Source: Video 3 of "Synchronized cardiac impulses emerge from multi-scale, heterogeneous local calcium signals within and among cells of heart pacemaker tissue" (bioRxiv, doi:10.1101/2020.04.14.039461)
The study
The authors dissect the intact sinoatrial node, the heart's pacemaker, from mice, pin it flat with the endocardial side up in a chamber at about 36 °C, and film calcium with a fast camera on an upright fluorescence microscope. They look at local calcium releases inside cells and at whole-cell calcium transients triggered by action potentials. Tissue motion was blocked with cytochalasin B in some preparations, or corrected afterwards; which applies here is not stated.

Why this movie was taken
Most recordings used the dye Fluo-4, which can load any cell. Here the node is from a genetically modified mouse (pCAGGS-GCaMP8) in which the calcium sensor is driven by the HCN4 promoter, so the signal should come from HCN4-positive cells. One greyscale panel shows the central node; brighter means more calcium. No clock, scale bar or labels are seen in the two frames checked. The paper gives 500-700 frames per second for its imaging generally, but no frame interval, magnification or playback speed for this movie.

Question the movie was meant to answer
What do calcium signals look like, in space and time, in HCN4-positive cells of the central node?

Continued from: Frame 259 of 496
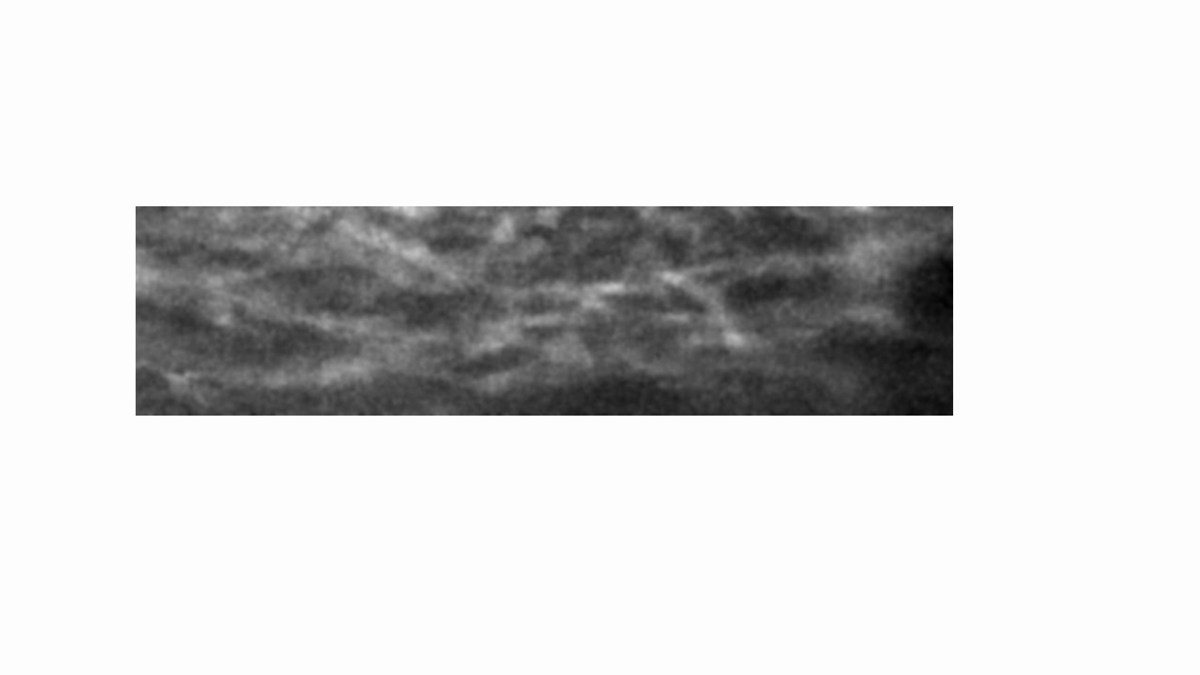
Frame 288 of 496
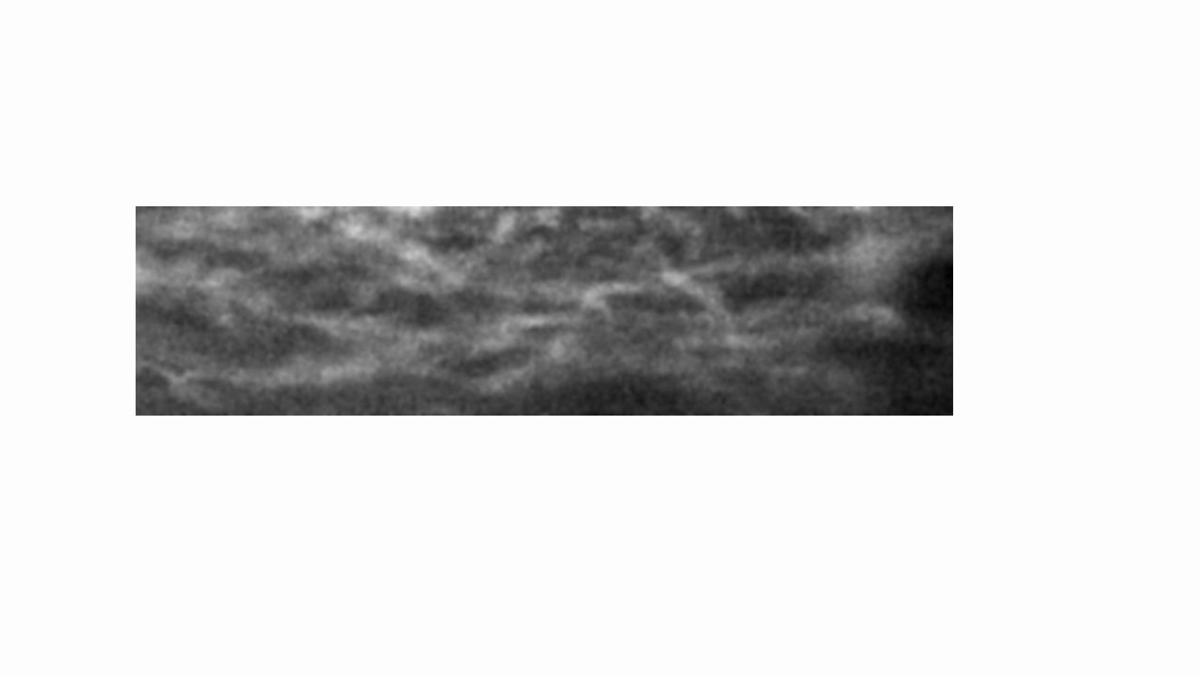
A dim cell beneath the stepped strand now gives the strongest calcium signal: the patch beside the lower segment rises by about a quarter and stays up for most of the interval, longer than most releases here, while faint strands extending from it toward the branching cell's tip brighten too. Several neighbouring sites releasing together, or one larger cell partly out of focus, would explain the breadth.

Other HCN4-positive cells join in separately. A thin, hooked strand at the end of the mesh farthest from the branching cell brightens around its bend. Its signal then extends along the adjoining limb, is strongest near mid-interval and fades by now, which fits ryanodine receptors recruiting neighbours along one cell before SERCA and the exchanger clear the calcium.

In the oblique cell, an even streak gives way to a compact spot near the upper end. A second spot follows farther down, and both are now blurring into the lower part. Earlier its signal extended toward the upper end, so this cell too shows no fixed direction; two independent sites remain possible.

The branching cell's tip dims, and the step returns to a thin arch after a brief spot, consistent with calcium removal. Release still shifts between cells without a shared transient.

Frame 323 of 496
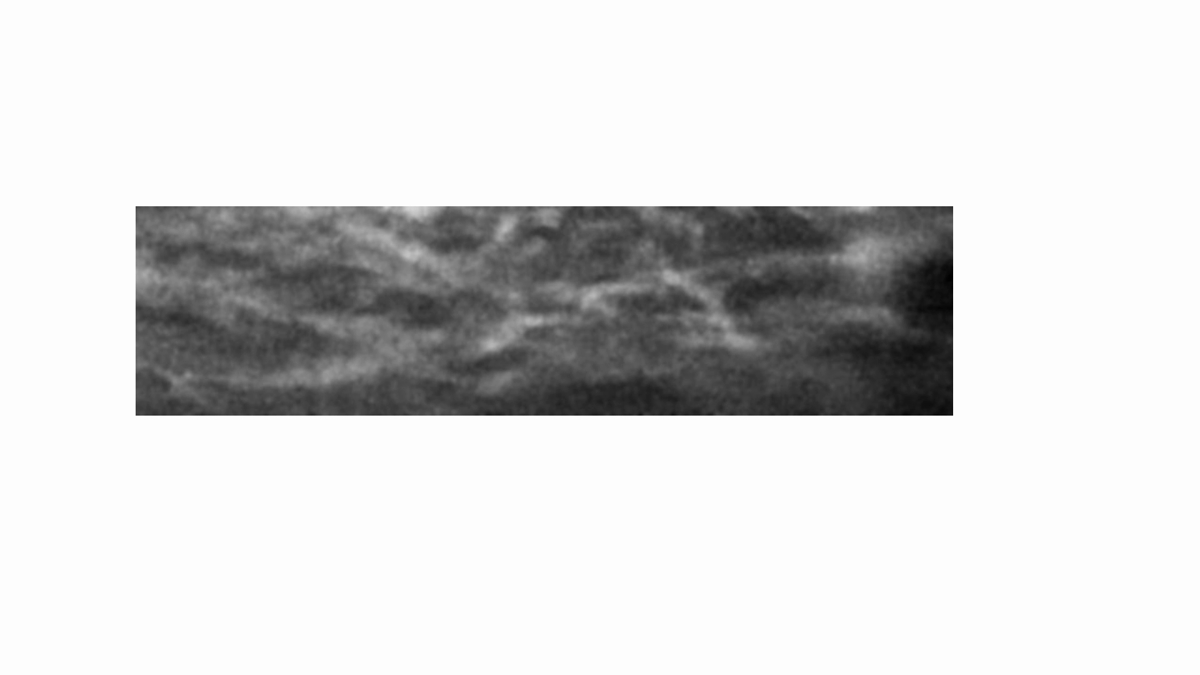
The HCN4-positive cells run through another staggered round. The oblique cell's release gathers into an intense compact spot early on, then dissolves into a streak as calcium spreads or is cleared. As it does, a signal starts partway down the band beneath it and climbs steadily toward the upper end, where it is still travelling now; a front this even is good evidence for a calcium wave.

The stepped strand follows with a fifth flare: the step is brightest just past mid-interval, then declines while the arm beyond it and the lower segment brighten, the lower segment most strongly at its far end now. This repeats the order away from the crossing, so ryanodine receptor recruitment regains support, although the reversed round before it still argues against a fixed direction.

Beside the branching cell's tip, a short band brightens as the step fades, the tip joins it, and the arm is rising only now. Here release reaches the tip before the arm, opposite to the last round. The diffuse patch beside the lower segment disappears.

The cells do not keep fixed delays from one another between rounds, so a common rhythm is not shown. Local release from independently cycling stores fits this best, with weak, staggered transients still possible. No transient sweeps the mesh.

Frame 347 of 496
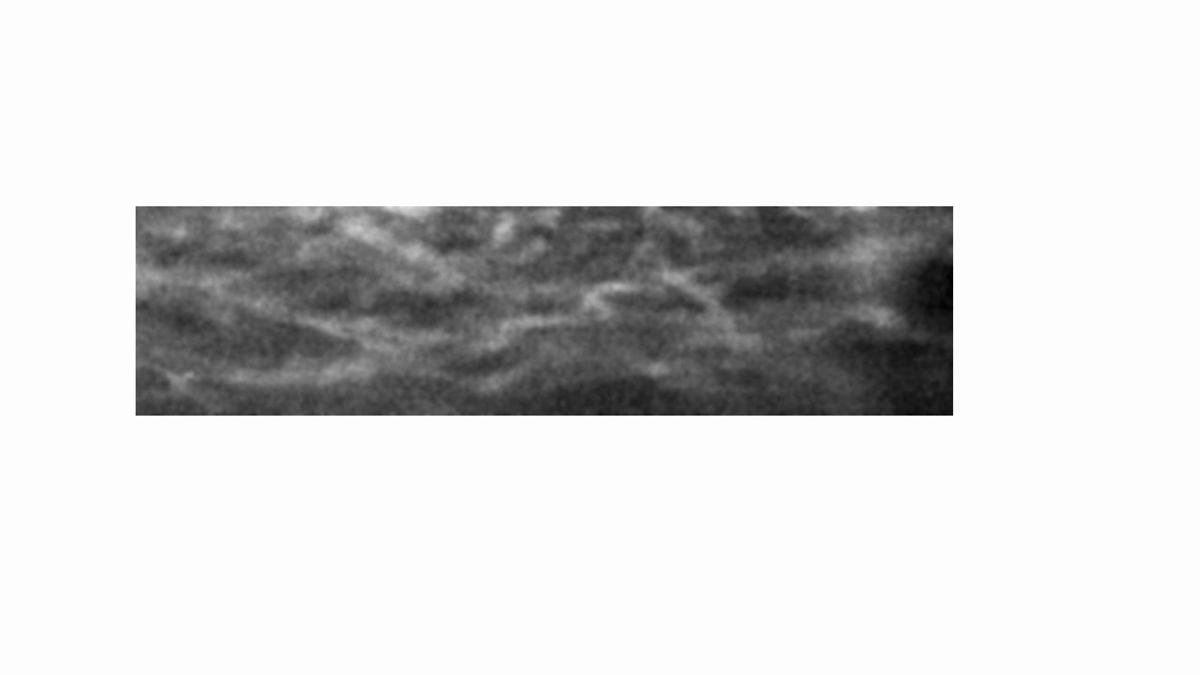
The HCN4-positive cells are mostly clearing calcium after the last round, while new release begins at the edges of the mesh. In the stepped strand, the lower segment holds its signal briefly, then thins to a faint line. The branching cell's tip dims from the start, whereas its arm brightens for a few more frames before it too fades, completing a spread from tip to arm. SERCA and the exchanger would remove calcium from both. The step keeps its hooked outline without a new flare.

New signals appear elsewhere. A small strand near the lower border, below and toward the step from the branching cell's tip, builds into a compact spot about a quarter above its usual level by now. A short strand beyond the branching cell, at the far edge of the mesh, is also rising. In the oblique cell the compact spot softens and the signal becomes strongest toward the upper end, while the wave in the band beneath it reaches that end and dies out. Separate sites or recruitment of ryanodine receptors along the cell could both explain this.

The patch beside the lower segment is at its dimmest. The strands hold their positions throughout, so these are changes in calcium rather than movement. No shared transient appears.

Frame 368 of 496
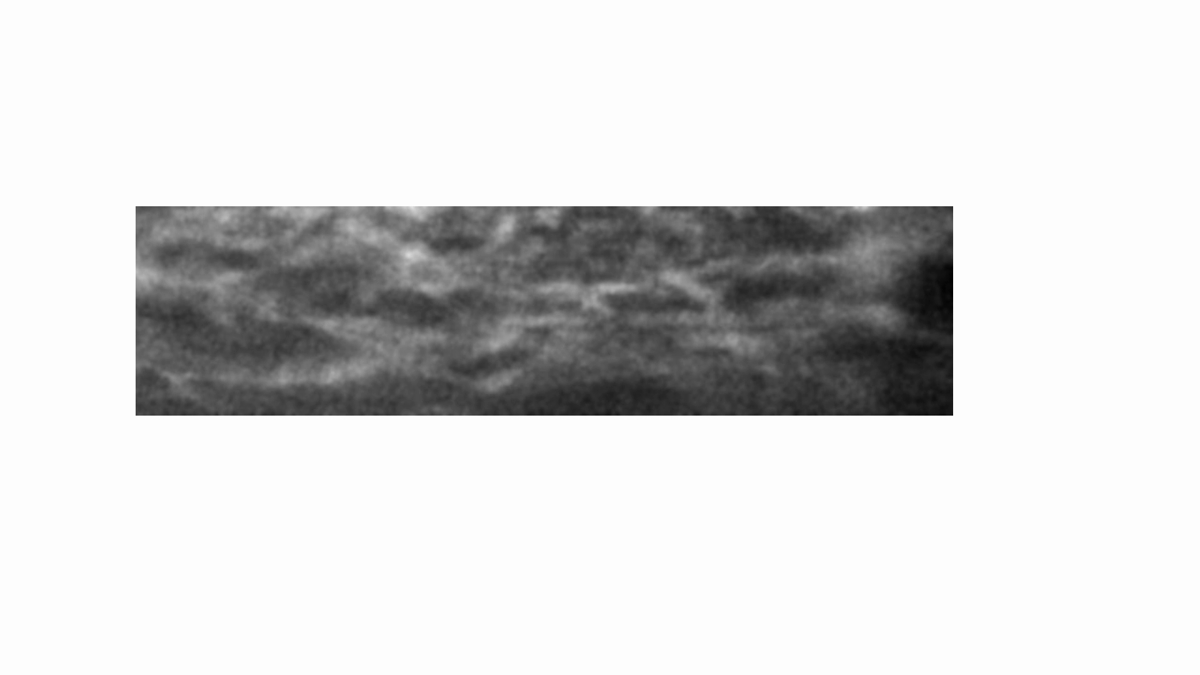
Calcium release shifts between sites at several places in the mesh. In the oblique cell, the upper end is bright at first and then fades. A separate spot appears at the lower end of the band beneath the cell, and by now the signal in the band is lengthening upward while the middle of the strand above it brightens. Two sites in parallel, overlapping cells fit this better than one wave running down a single cell; in the band itself, ryanodine receptors seem to be recruiting neighbours toward the upper end.

Beyond the branching cell, the short strand at the edge of the mesh peaks early, about a third above its usual level, and then softens, a separate local release. The branching cell's tip recovers slightly by now.

The stepped strand changes from a hook to a fork because its active part moves: the segment toward the crossing is raised first, then fades as the arm beyond the step brightens by about a fifth. This is a weak repeat of the order away from the crossing. The cells still share no transient.

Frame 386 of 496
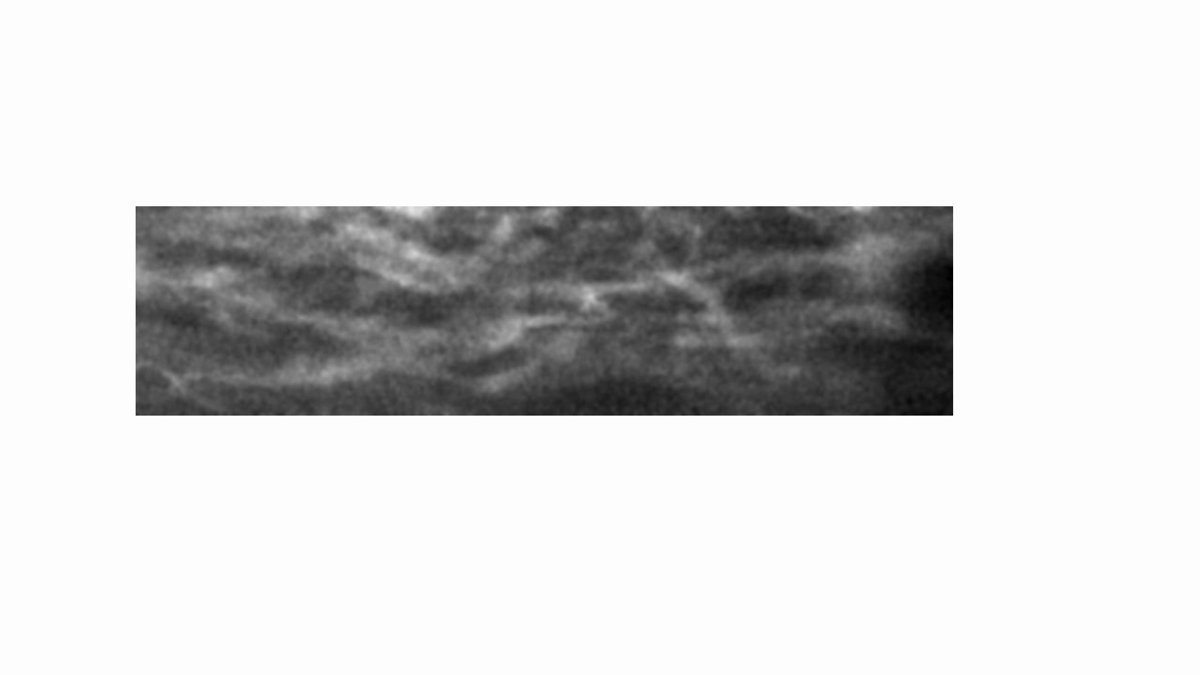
The band beneath the oblique cell completes one of the largest calcium waves of the movie, while a dim cell under the stepped strand releases just as strongly. In the band, the signal that began at the lower end runs up its whole visible length, widening into a bright streak that peaks just past mid-interval; by now the lower end has cleared and the upper part is still bright. The strand above it keeps its own spot throughout, so the near-parallel streaks are at least two overlapping cells. Released calcium opening neighbouring ryanodine receptors, with SERCA and the exchanger clearing behind, explains the moving front.

The patch beside the lower segment rises by about a third early on and then declines. At about the same time the lower segment brightens at its far end, and this signal spreads toward the step, where a small spot now sits. The near coincidence of patch and segment could mean coupling, or chance overlap.

The branching cell's arm becomes more continuous near mid-interval, and a short band lies beside its tip. Farther out beyond the oblique cell, another strand brightens by about a quarter. No shared transient appears.

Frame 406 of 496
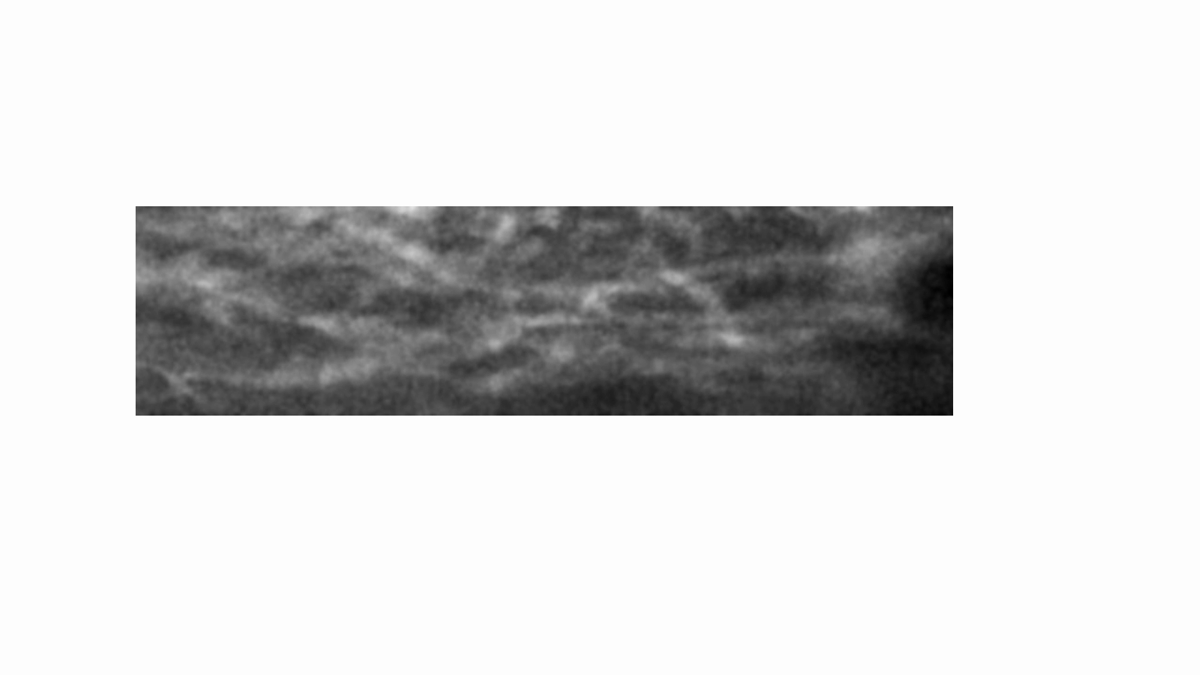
The HCN4-positive cells continue to release out of step, with the stepped strand active before the branching cell's tip. The strand's step and the segment leading to the crossing brighten together around mid-interval, then soften. This flare looks weaker than most and does not travel clearly in either direction.

In the branching cell, the arm and the short band beside the tip are dimming at the start. A compact spot then appears at the tip and is brightest now, with the arm starting to recover alongside it rather than leading it. About 25 frames separate the arm's earlier brightening from the tip's, longer than one release usually lasts here, so a second, independent ryanodine receptor site is as likely as spread down the cell.

The lower segment's upper part keeps a thin signal, while a small, distinct patch grows beside it, near an earlier diffuse one; another cell may be releasing repeatedly there. The band beneath the oblique cell clears, leaving the strand above it without a new strong flare. The outer strand beyond it stays raised. No shared transient appears.

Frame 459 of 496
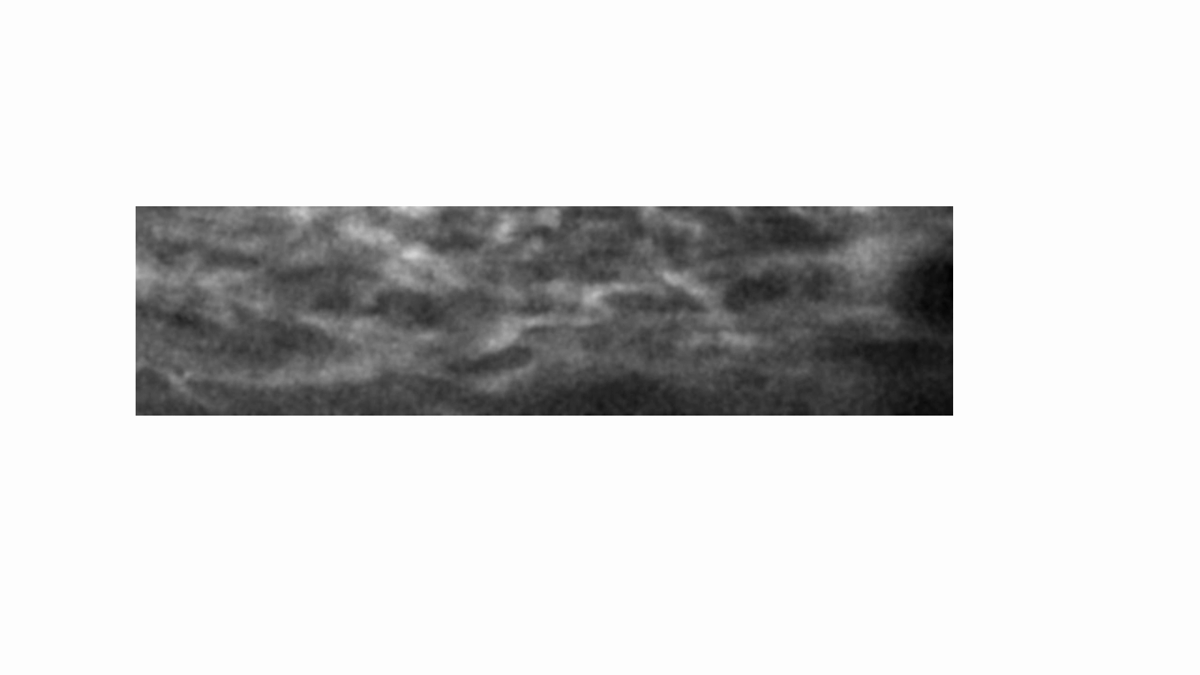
Calcium release in the stepped strand flares strongly soon after its previous weak flare. The step brightens, then the signal also fills the segment toward the branching cell's crossing, while the branching cell's tip dims as calcium is removed. How this flare ends is not recorded: between frames 424 and 425 the recording jumps, and calcium patterns change across the whole mesh at once while the strands stay in place. An unknown stretch is missing, so the sudden loss of signal in the step and segment is not calcium clearance.

After the jump, a dim cell beneath the stepped strand holds a bright patch, over a quarter above its usual level, which then fades. The arm beyond the step next gives one of the strongest signals of this strand, and as it declines the step begins to rise. That is the order toward the crossing, as if ryanodine receptors can start a wave from either end, though two sites releasing in turn would also fit. The lower segment brightens only late, and is now continuous with the step.

The branching cell's tip is weak until it partly recovers now. In the oblique cell, a spot returns, and the band beneath it brightens from its lower end upward. No shared transient appears.

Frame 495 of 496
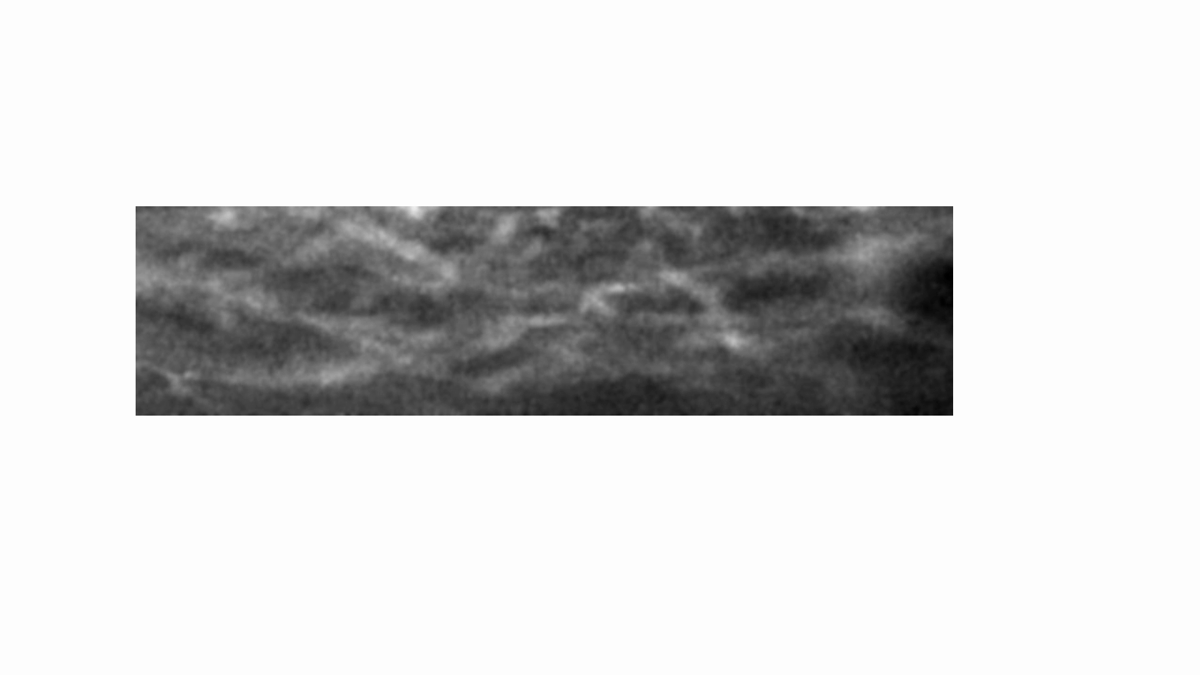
The HCN4-positive cells end the movie in another staggered round. In the stepped strand the step brightens first, then the signal moves along the segment toward the crossing over about ten frames and fades to a weak fork. Together with the arm beyond the step, which was bright beforehand, this makes one slow passage toward the crossing, opposite to the clearest earlier waves.

In the branching cell, the tip brightens modestly first, then the arm, and a compact spot appears at the tip only at the end. This cell therefore has no fixed order: arm and tip have each led, so local recruitment of ryanodine receptors from more than one starting site, or independent sites, is more likely than a regular wave from the crossing.

The lower segment broadens briefly, then thins as calcium is probably cleared. The band beneath the oblique cell peaks early, its signal climbing toward the upper end, and then fades to an even streak. Along the mesh's lower border, another strand brightens past mid-interval.

Across the movie, these cells differ in timing, site and extent of calcium signal, with no shared transient. Weak, staggered cell-wide transients remain unresolved, so not every flare can be called local release.

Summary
Sinoatrial pacemaker cells depolarise on their own through HCN4 current and through sodium-calcium exchange driven by calcium release. At threshold, calcium entry triggers a whole-cell transient, which SERCA and the exchanger clear. The exact timescale is unknown, so times here are frame numbers.

HCN4-positive cells showed modest calcium rises, roughly 10 to 50% above each site's low level. A typical rise lasted about 20 frames at half height and returned to the same site after some 50 to 80 frames. The oblique cell and the band beneath it brightened first (22-49). A short wave then ran through the stepped strand, from the segment near the branching cell's crossing to the step and the arm beyond it (63-103). Similar staggered rounds continued in these cells, the branching cell and several dim cells under the stepped strand, which gave some of the largest rises (about 198, 270, 375, 432). The clearest wave climbed the band beneath the oblique cell (363-386). No transient swept the mesh. The recording jumps between frames 424 and 425, so events cannot be timed across that point. Ryanodine receptors recruiting their neighbours probably explain the moving signals; weak single-cell transients and overlapping cells remain possible. The strands stayed in place and in similar focus, so tissue motion explains little.

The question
The movie answers the question for space and order, but not for real time. Calcium signals in HCN4-positive cells are local, modest and staggered: they occupy part of a strand, recur at the same sites, sometimes travel along it, and differ between neighbours. The mean brightness of the field varied by less than 4%, and sites showed no general tendency to brighten together. By contrast, in the authors' Fluo-4 movies of this tissue (Videos 2 and 6), bright cells more than double in brightness at regular intervals (about 55 and 84 frames). Sensor and display differ, so amplitudes cannot be compared strictly, but nothing here resembles those flashes. This agrees with other reports that many node cells give only subthreshold calcium signals (PMC9780451).

The movie does not fully separate local release from weak, delayed whole-cell transients, because cell borders, the frame interval and action potentials are missing. If the paper's general 500-700 frames per second applied, a typical rise would last 30-40 ms and the movie about 0.7-1 s, long enough for several beats.

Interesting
1. Waves run both ways along the same strand. In the stepped strand the signal moves away from the crossing in some rounds (65-93, 183-199) and toward it in others (244-256, 445-479). In the band beneath the oblique cell it runs down at 6-23 and up at 304-333 and 363-386. Release may start wherever the store recovers first. I am fairly confident of the directions, less so that each strand is one cell. Line scans with a membrane marker, before and after ryanodine receptor block, would test it.

2. The branching cell has no fixed starting site: the arm leads the tip at 250-260, but the tip leads the arm at 318-328 and 467-483. Several release sites in one cell, or two overlapping cells, could explain this. Moderate confidence.

3. Single sites can be nearly rhythmic for a while (the segment beside the step at 65, 125, 185 and 256), yet I found no dependable delay between the main cells. Independently cycling stores fit better than a common drive, but the record is short and cut. Low to moderate confidence. Longer recordings with known timing, simultaneous voltage imaging and gap-junction block could distinguish these.

4. A thin strand above the step brightened by about a quarter around frames 165-210 and stayed bright to the end. A lasting calcium rise and a change of focus are both possible; a calcium-insensitive reference label would tell.

